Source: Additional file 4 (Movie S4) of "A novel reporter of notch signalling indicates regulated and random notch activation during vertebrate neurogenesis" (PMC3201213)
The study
The authors build a short-lived fluorescent reporter of Notch signalling and use it to follow Notch activity in single neural progenitors of the embryonic chick spinal cord, in relation to the cell cycle.

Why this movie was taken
It follows one cell lineage in a cultured slice of chick neural tube, electroporated at stage HH8-HH11 with two plasmids. pHes5-VNP is the Notch reporter: the Hes5-1 promoter drives VNP, an unstable nuclear Venus (yellow fluorescent protein; probably the green/yellow signal here). pCAG-CherryNLS drives a stable nuclear red protein in all electroporated cells. Blue dots were added by the authors to mark the analysed lineage. Single panel, wide-field microscopy, deconvolved, maximum intensity projection of 30 planes 1.5 µm apart. According to the caption, basal is left and apical is right. The printed clock (hours:minutes) runs from -10:02 to 08:59, about 7 min per frame; its zero is a reference point chosen by the authors. No scale bar is given.

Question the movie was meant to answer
When is reporter signal present in the marked cell and any descendants, and how does its level change over time in relation to cell division?

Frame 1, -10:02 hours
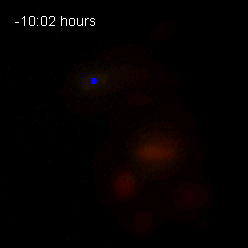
The tissue is a neuroepithelium, a single layer of elongated progenitors, each spanning the embryonic chick neural tube from its basal surface to its apical (lumenal) surface. In such epithelia, nuclei move with the cell cycle, typically lying basally in S phase and reaching the apical surface for mitosis. Notch receptors bound by Delta-type ligands on neighbours release an intracellular domain that enters the nucleus and, with its DNA-binding partner, activates Hes genes. Hes proteins repress proneural genes and hold the cell as a progenitor; cells that lose Notch signalling can become neurons. Because VNP is unstable, its level should track recent Hes5-1 promoter activity with a lag for synthesis, maturation and decay, whereas stable CherryNLS records that a cell took up DNA. The experiment asks how Notch activity changes around division and between daughters.

At this point only a few scattered nuclei express detectable protein, all weakly, probably because the plasmids were introduced recently. The marked progenitor's nucleus lies basally, which fits interphase but does not fix its phase. It carries a very faint signal in which VNP appears to contribute, so reporter activity is low at most. A more apical, elongated nucleus has more CherryNLS and some VNP, while its rounder, more basal neighbour shows mainly CherryNLS, suggesting that Notch output already differs between cells.

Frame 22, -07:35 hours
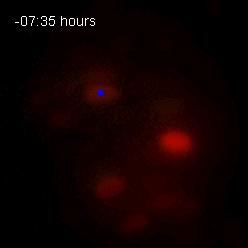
The electroporated progenitors are building up CherryNLS as expression from the constitutive plasmid matures, while Notch reporter output is low and falling. The marked progenitor's CherryNLS climbs about threefold, but its faint VNP roughly halves within the first half hour or so, then stays just detectable, with at most a slight return by -07:35. Because VNP is unstable, this suggests a weak earlier response that has faded, leaving little Hes5-1 promoter activity. Its nucleus remains on the basal side and shows no sign of division, consistent with continuing interphase.

The strongly labelled neighbour does much the same, a little later. Its nucleus shifts apically mostly in the first half hour and then holds its place, while its CherryNLS climbs steadily and its VNP holds until about -09:10, then halves by -08:30. Both cells therefore lose reporter as CherryNLS accumulates, so the change in colour balance reflects a real VNP loss as well as CherryNLS gain. The signals lie close to the detection limit, and an early imaging effect shared by both cells is possible. The rounder basal cell, earlier almost purely CherryNLS, gains a very slight VNP signal over the same period, so the trend is not uniform across the tissue.

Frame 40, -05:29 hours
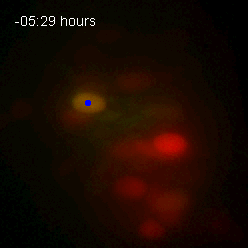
The marked progenitor has switched up its Notch response. VNP changes little until about -06:53, then climbs and rises fastest over the last 40 minutes, outpacing CherryNLS. Because VNP turns over quickly, this points to stronger Hes5-1 promoter activity, probably from ligand on neighbouring cells, beginning somewhat earlier because the protein must be made and mature. The nucleus stays undivided and drifts slightly further basally, so the rise occurs in interphase, without a preceding division in view.

The response is selective. The CherryNLS-rich apical neighbour brightens further without a matching VNP gain, which argues against general plasmid maturation as the sole cause. A dimmer CherryNLS nucleus emerges on its basal side, probably a separate overlapping cell, since no mitosis is seen. The lower basal cell's nucleus moves apically and loses its slight VNP tint, so that earlier gain was not sustained. Diffuse VNP signal apical to the marked nucleus may come from other weakly responding cells out of focus.

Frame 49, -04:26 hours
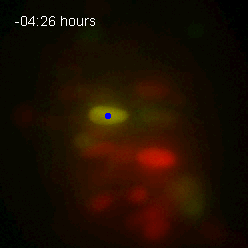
The marked progenitor keeps strengthening its Notch response. VNP climbs fairly steadily through the hour while its CherryNLS changes little, so Hes5-1-driven synthesis still outpaces reporter decay. Its nucleus, elongated and undivided, now moves apically, reversing the earlier basal drift. This could be the start of the return that precedes mitosis in such epithelia, but tissue movement may contribute.

Two other cells probably divide. The lower CherryNLS cell's signal becomes broad and dim by -05:22, as expected if nuclear envelope breakdown releases the NLS protein, and two smaller nuclei without clear VNP are distinguishable by about -04:47. On the apical side, a nucleus that has just begun to show VNP becomes a larger, diffuse, round body by -05:01 to -04:47, then lengthens and narrows in the middle by -04:26, as a cell rounding up and cleaving at the apical surface would. Its VNP was first detectable less than an hour before it rounded and keeps rising as it does so, a much shorter lead than the marked cell already shows. Overlapping cells could mimic either division.

The CherryNLS-rich neighbour briefly rounds but keeps its signal confined, then elongates and slides basally, still without evident VNP. Its dimmer companion moves farther basally, supporting a separate cell. Faint VNP also appears in a basal cell.

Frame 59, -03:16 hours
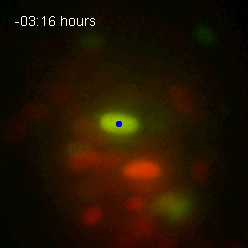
The marked progenitor is still strengthening its Notch response in interphase. VNP rises throughout and by -03:16 clearly outweighs its CherryNLS, so Hes5-1-driven synthesis still exceeds reporter decay. The earlier apical movement was not a sustained return: the nucleus slips slightly basally, then moves apically over the last 14 minutes. The CherryNLS-rich neighbour does not share that final step, so bulk tissue movement alone does not explain it. Approach to mitosis is possible, but the nucleus remains elongated and intact.

The CherryNLS-rich neighbour, long without evident VNP, gains some from about -04:05 while its nucleus travels basally. It probably enters its own phase of Notch signalling, nearly three hours after the marked cell's rise began.

The apical VNP body that rounded and constricted in the previous hour separates into two compact VNP-positive nuclei by -04:12, which come to overlap and move basally together. The sequence of rounding, narrowing and separation makes them probable sisters, and the more CherryNLS-tinted one lies against the bright neighbour's haze, so their apparent difference in content may be overlap. Their brightening fits re-import of inherited reporter into new nuclei, with some further synthesis possible. The presumed daughters of the lower CherryNLS cell remain separate and without clear VNP.

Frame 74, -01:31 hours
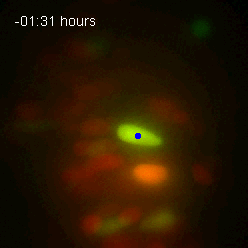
The marked progenitor sustains a strong Notch response while its nucleus makes an apical excursion. VNP rises mainly before about -02:20, peaks near -02:00 and then levels off. Almost none of the nucleus reaches the display limit, so the plateau is probably real: the same unstable reporter protein has a half-life of about 1.8 hours in mouse embryonic stem cells (PMC3602340), so holding this level would require Hes5-1-driven synthesis to continue at a rate that roughly balances decay. The nucleus wavers without net progress until -01:52, then advances apically over 21 minutes as its apical end tapers, as if it were being squeezed into a narrower part of the cell. The CherryNLS-rich neighbour does not advance with it, so bulk drift is not the whole cause. The movement could belong to the G2 approach to mitosis, but the nucleus remains intact and one excursion does not establish a committed return.

That neighbour's VNP climbs steadily, confirming that its Notch response started late.

The probable VNP-positive sisters separate as one travels basally among the presumed CherryNLS daughters, whose own VNP remains unclear. From about -02:13 a thin VNP streak appears far basally, in line with the marked nucleus along the apicobasal axis. It is too thin for a nucleus and is probably the marked progenitor's own basal process.

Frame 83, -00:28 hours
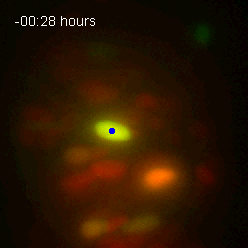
The marked progenitor is still in interphase with its Notch response high, and its nucleus has not committed to the apical surface. It advances apically for one more step, to -01:24, then drifts back by about one nuclear length, retreating basally fastest over the last 14 minutes. The CherryNLS-rich neighbour ends slightly more apical, so bulk drift cannot explain the retreat; crowding by neighbouring nuclei may be pushing it.

As it retreats, the nucleus becomes shorter and more compact but stays intact. VNP stays within about a tenth of its earlier level, dipping and then recovering as the nucleus shrinks, which points to continued Hes5-1-driven synthesis rather than a shutdown. CherryNLS rises more, mostly in the last half hour. Compaction concentrates both proteins, so the larger CherryNLS gain means that VNP is no longer accumulating as fast as the stable protein.

The thin VNP streak persists basal to the nucleus, in line with it, consistent with its basal process. The neighbour briefly rounds, then elongates without dividing and gains little further VNP. Two VNP-positive nuclei lower in the epithelium also move basally. One now overlaps a presumed CherryNLS daughter, so the VNP tint there need not mean that cell has responded.

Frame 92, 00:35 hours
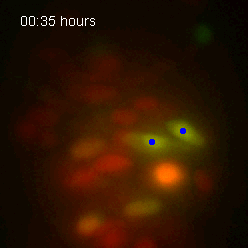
The marked progenitor divides, and both daughters inherit its reporter. At -00:21 nuclear VNP and CherryNLS drop abruptly while the basal process lights up, continuous with the nucleus, so the nuclear envelope has probably begun to break down before the cell contents move. They then rush apically by nearly two nuclear lengths in 14 minutes: at -00:14 the signal fills a larger, dimmer cell body with an apical taper, and by -00:07 the cell is round near the apical side, its basal process no longer visible. This final run is far faster than any earlier drift. The cell stays round through 00:00, has lengthened and begun to cleave by 00:07, and shows two daughters distinctly by 00:14.

The abrupt dimming mostly reflects dilution of nuclear protein into the cytoplasm, so it does not show that Notch signalling has stopped. Transcription is known to be largely silenced in mitosis, so the daughters' similar VNP is probably mostly maternal protein.

By 00:35 both daughters have elongated, one lying more basally, and each signal is becoming concentrated centrally, probably as new nuclei re-import the NLS-tagged proteins. The CherryNLS-rich neighbour becomes rounder, but its signal stays confined and it remains undivided.

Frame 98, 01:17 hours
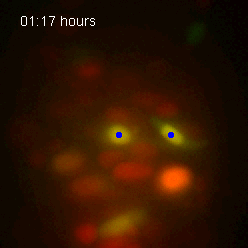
The two daughters rebuild interphase nuclei and begin moving apart. Signal spread through each cell condenses into a compact nucleus, fastest by about 00:56, as expected when reassembled envelopes re-import NLS-tagged proteins. The more basal daughter travels basally and rounds up. Its sister moves less and stays spindle-shaped, with faint signal still in both tapering processes, so its import is less complete or its cytoplasm simply easier to see.

Both nuclei remain clearly VNP-positive and similar. Their brightening therefore reflects concentration and cannot yet be read as renewed Notch signalling. CherryNLS gains share in both, which fits decay of inherited VNP but also faster CherryNLS import, since the apical daughter's processes look richer in VNP than its nucleus.

The CherryNLS-rich neighbour, still undivided, gradually loses VNP share, suggesting its late Notch response is waning. Lower down, the VNP-positive nucleus separates from the CherryNLS nucleus, which is left without clear VNP, supporting overlap as the source of its earlier tint.

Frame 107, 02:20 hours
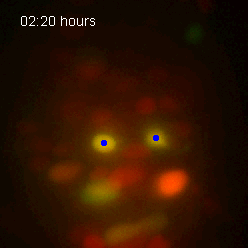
Both daughters are now in early interphase with rebuilt nuclei, holding VNP that was probably mostly inherited but may already be partly replaced. Their combined VNP stays level over the hour. The same reporter protein has a half-life of about 1.8 hours in mouse embryonic stem cells (PMC3602340), so inheritance alone should have lost roughly a third; finishing nuclear import could hide some of that loss, and renewed synthesis could make it up. CherryNLS gains share in both. The apical nucleus becomes somewhat dimmer but keeps a slightly larger VNP share, a difference too small to read as unequal Notch activity.

The basal daughter travels basally until 01:52, springs back apically by about a nuclear length within 7 minutes as its nucleus stretches along that axis, then moves basally again. The bright CherryNLS neighbour hardly moves, so this is not bulk drift; pushing by crowded nuclei is a plausible cause. The apical daughter goes slightly apically until 01:45, then leaves basally, rounding up as its visible processes fade, which suggests nuclear import is nearing completion.

The neighbour's VNP now falls in absolute level as well as share. Meanwhile, VNP strengthens from 01:38 in a more basal cell with little CherryNLS, beside or overlapping a weakly tinted nucleus, probably a new Notch response.

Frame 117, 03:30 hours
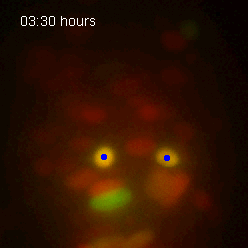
Both daughters are in early interphase and are probably still making some reporter. Three and a half hours after division their combined VNP is about as high as at 01:17, whereas inherited protein alone, at the 1.8-hour half-life measured for this reporter in mouse embryonic stem cells (PMC3602340), should have fallen by more than half. The CherryNLS-rich neighbour shows that VNP can fall in this tissue: it loses about 40% between 00:49 and 02:41. Continued low Hes5-1 activity, or translation of inherited messenger RNA, could sustain the daughters; brightening as the nuclei compact could contribute, since CherryNLS rises too. It rises more, so both nuclei shift in parallel toward CherryNLS. The apical daughter's basal departure did not last: it moves apically until 02:55, then settles.

The neighbour enters mitosis. Between 02:48 and 02:55 its nuclear signal abruptly spreads through a larger, rounded body, consistent with envelope breakdown. By 03:30 daughters are not resolved. Its VNP rise began nearly seven hours earlier, close to the marked progenitor's interval, but unlike that cell it divides after its reporter has waned.

Lower down, the CherryNLS-poor cell's VNP climbs strongly, confirming a new Notch response distinct from the adjacent CherryNLS nucleus.

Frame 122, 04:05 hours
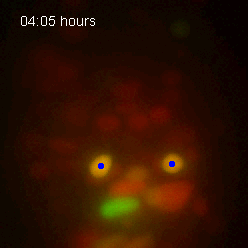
The two daughters remain in early interphase with no sign of a strong new Notch response, and their VNP begins to slip. The basal nucleus loses a little VNP and shifts further toward CherryNLS, as expected once decay outruns replacement. Its sister becomes rounder without gaining VNP share, so the two now look nearly matched. The nuclei move slightly further apart along the apicobasal axis, while their shared sideways shift, which other nuclei also follow, is probably tissue drift.

The CherryNLS-rich neighbour has not clearly finished dividing. Its broad, diffuse CherryNLS body persists beside the apical daughter through 04:05, more than an hour after its envelope probably broke down and far longer than the marked cell stayed round. From 03:44 to 03:58 two VNP-tinted nuclei emerge basal to this body. They carry much more VNP relative to CherryNLS than the neighbour had, and they appear while its undivided body is still visible, so they are probably other cells rather than its daughters.

The CherryNLS-poor cell's VNP strengthens further as its nucleus separates from the adjacent CherryNLS nucleus; reduced overlap contributes, but its Notch response persists.

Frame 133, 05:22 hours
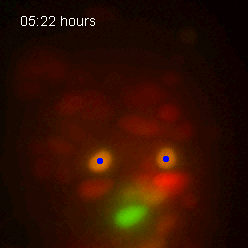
Both marked daughters now steadily lose VNP, and neither restarts a strong Notch response more than five hours after division. Combined VNP falls by about a fifth over this interval while CherryNLS changes little, so the shift toward CherryNLS is now a real loss of reporter: decay exceeds replacement. The fall is still slower than the reporter's known turnover would give without synthesis, so weak promoter activity probably continues. Both nuclei stay intact and rounded, and the apical one drifts only slightly basally, so they remain in interphase with no evident difference in Notch activity.

Beside the apical daughter, the CherryNLS-rich neighbour probably completes its division. Its broad body splits at about 04:19 into two CherryNLS bodies lying side by side along the apical surface, one dimmer, and from about 04:40 a bright nucleus without clear VNP condenses there, as re-import into a daughter nucleus would produce. Overlap with a second CherryNLS nucleus and with the two VNP-tinted nuclei leaves the lineage uncertain.

The CherryNLS-poor cell keeps strong VNP, so its Notch response persists. Its nucleus slips slightly basally until 04:40, then moves apically and shortens without dividing.

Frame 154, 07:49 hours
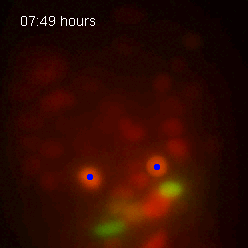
Both marked daughters have now lost more than half of their VNP, with no sign of a renewed strong Notch response nearly eight hours after division. Combined VNP falls by nearly half over this interval alone, faster than before, while CherryNLS holds steady, so any remaining Hes5-1-driven synthesis is probably waning. The basal nucleus is slightly ahead. Both stay compact and undivided, so they remain in interphase, and the small lead does not establish different Notch activity or fate.

The CherryNLS-poor cell divides with its Notch reporter high. Its nuclear signal dims by 05:50 and by 05:57 fills a long process extending both basally and apically, as expected after envelope breakdown. The contents gather apically into a broad, rounded body by 06:25. Two lobes appear near the apical side by 06:32, and two VNP-positive nuclei by 07:00, so both probably inherit reporter. One then travels basally while the other stays apical, brighter and with more CherryNLS tint, perhaps partly from overlap or focus. Like the marked progenitor, this cell loses envelope integrity before its contents run to the apical surface. Its VNP rise began under five hours before division, weakening the hint of a fixed 6.5-hour interval, though response before mitosis recurs.

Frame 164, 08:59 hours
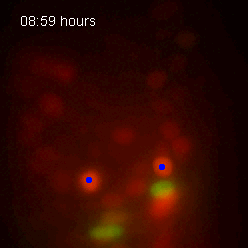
Both marked daughters end the movie with low Notch output. Their VNP continues to fall, nearly in step, to about a third of its level in the first hours after division, while CherryNLS is steady, so decay outruns any new synthesis. The amount left nine hours on is far more than inherited protein alone should leave at the half-life reported for this reporter, so some synthesis after division is likely, although the half-life in these cells is not measured here. The apical nucleus elongates briefly from about 08:17, probably squeezed by neighbours, then rounds again; neither divides. The progenitor's own rise came in interphase, about seven hours before mitosis, so the daughters could yet respond later. Their low VNP therefore cannot distinguish waiting progenitors from cells becoming neurons.

The second lineage's two daughters remain VNP-positive two hours after dividing. The apical one dims and, from 08:24, slips basally beside the bright CherryNLS nucleus. Its CherryNLS tint is confined to the side touching that nucleus, supporting overlap as the source. Its sister gains CherryNLS tint from 08:38, where the fading, VNP-tinted nuclei probably overlap it, so VNP decay there is not established.

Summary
Spinal cord progenitors read Delta-type ligand on neighbours through Notch, whose cleaved domain activates Hes genes. Unstable VNP follows recent Hes5-1 promoter activity with a lag, while stable CherryNLS marks electroporated cells. The marked progenitor starts at -10:02 with faint reporter that fades further. VNP rises in interphase from about -06:53, dominates CherryNLS by -03:16, and holds a plateau from about -02:20 to -00:28. The nucleus advances and retreats; at -00:21 nuclear proteins spill into the basal process, and the cell contents then run to the apical side within 14 minutes. The cell rounds by -00:07, cleaves from 00:07, and two daughters are distinct by 00:14. Both inherit similar VNP, which new nuclei concentrate by about 01:17. Combined VNP stays level until about 03:30, then falls in parallel to about a third by 08:59. Neither daughter mounts a strong new response or divides. Other cells respond on their own schedules: one apical cell probably divides around -04:30 soon after its VNP appears, and a second lineage divides with high VNP between about 05:50 and 07:00.

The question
The movie answers this clearly for reporter signal and partly for Notch activity. Reporter is faint at -10:02, rises during interphase hours before division (-06:53 to -02:20), and is still strong when the progenitor enters mitosis. Both daughters carry it at 00:35, hold it until about 03:30, and lose it together by 08:59. Their early signal is probably mostly inherited, but it persists longer than the 1.8-hour half-life of this reporter protein in mouse embryonic stem cells allows (PMC3602340), and longer than VNP lasts in a neighbouring interphase nucleus. Some synthesis after division is therefore likely, from residual Notch activity or inherited messenger RNA. Dilution at envelope breakdown, nuclear compaction, overlap and focus limit measurement; display saturation hardly affects the marked cell. The cell-cycle phase of the rise is unmarked, one lineage cannot establish a rule, and daughter fates remain unknown. In two companion movies, daughters first gain clear VNP roughly 6 to 15 hours after division, one before its sister in each, so nine hours may be too short to exclude a later response.

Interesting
1. The progenitor's nucleus approaches the apical side, then retreats, and its final run to the surface begins only as its nuclear proteins escape. The CherryNLS-poor cell shows the same order. Crowding may interrupt slower movements, while rounding in mitosis may drive the last run. Confidence is good for the movement, low for the cause. Membrane and nuclear-envelope reporters, with actomyosin or microtubule inhibition, could test it.

2. The interval from VNP rise to mitosis differs: about 6.5 hours in the marked cell, nearly seven in the CherryNLS-rich neighbour, whose VNP had already waned, under five in the CherryNLS-poor cell, and about an hour or less in the apical cell. Response onset may depend on local ligand rather than a fixed cell-cycle timer. Confidence is low, with four cells and detection thresholds that vary. Many lineages with a PCNA and a Delta reporter would test it.

3. The daughters keep VNP for hours in compact, mostly rounded nuclei, then lose it together. This could mean a brief shared Notch response after division, inherited messenger RNA, or slower reporter turnover in these cells. Confidence is good for the time course, low for the cause. Blocking Notch cleavage just after division would separate them, and Sox2 and HuC/D staining of the same cells would distinguish fates.

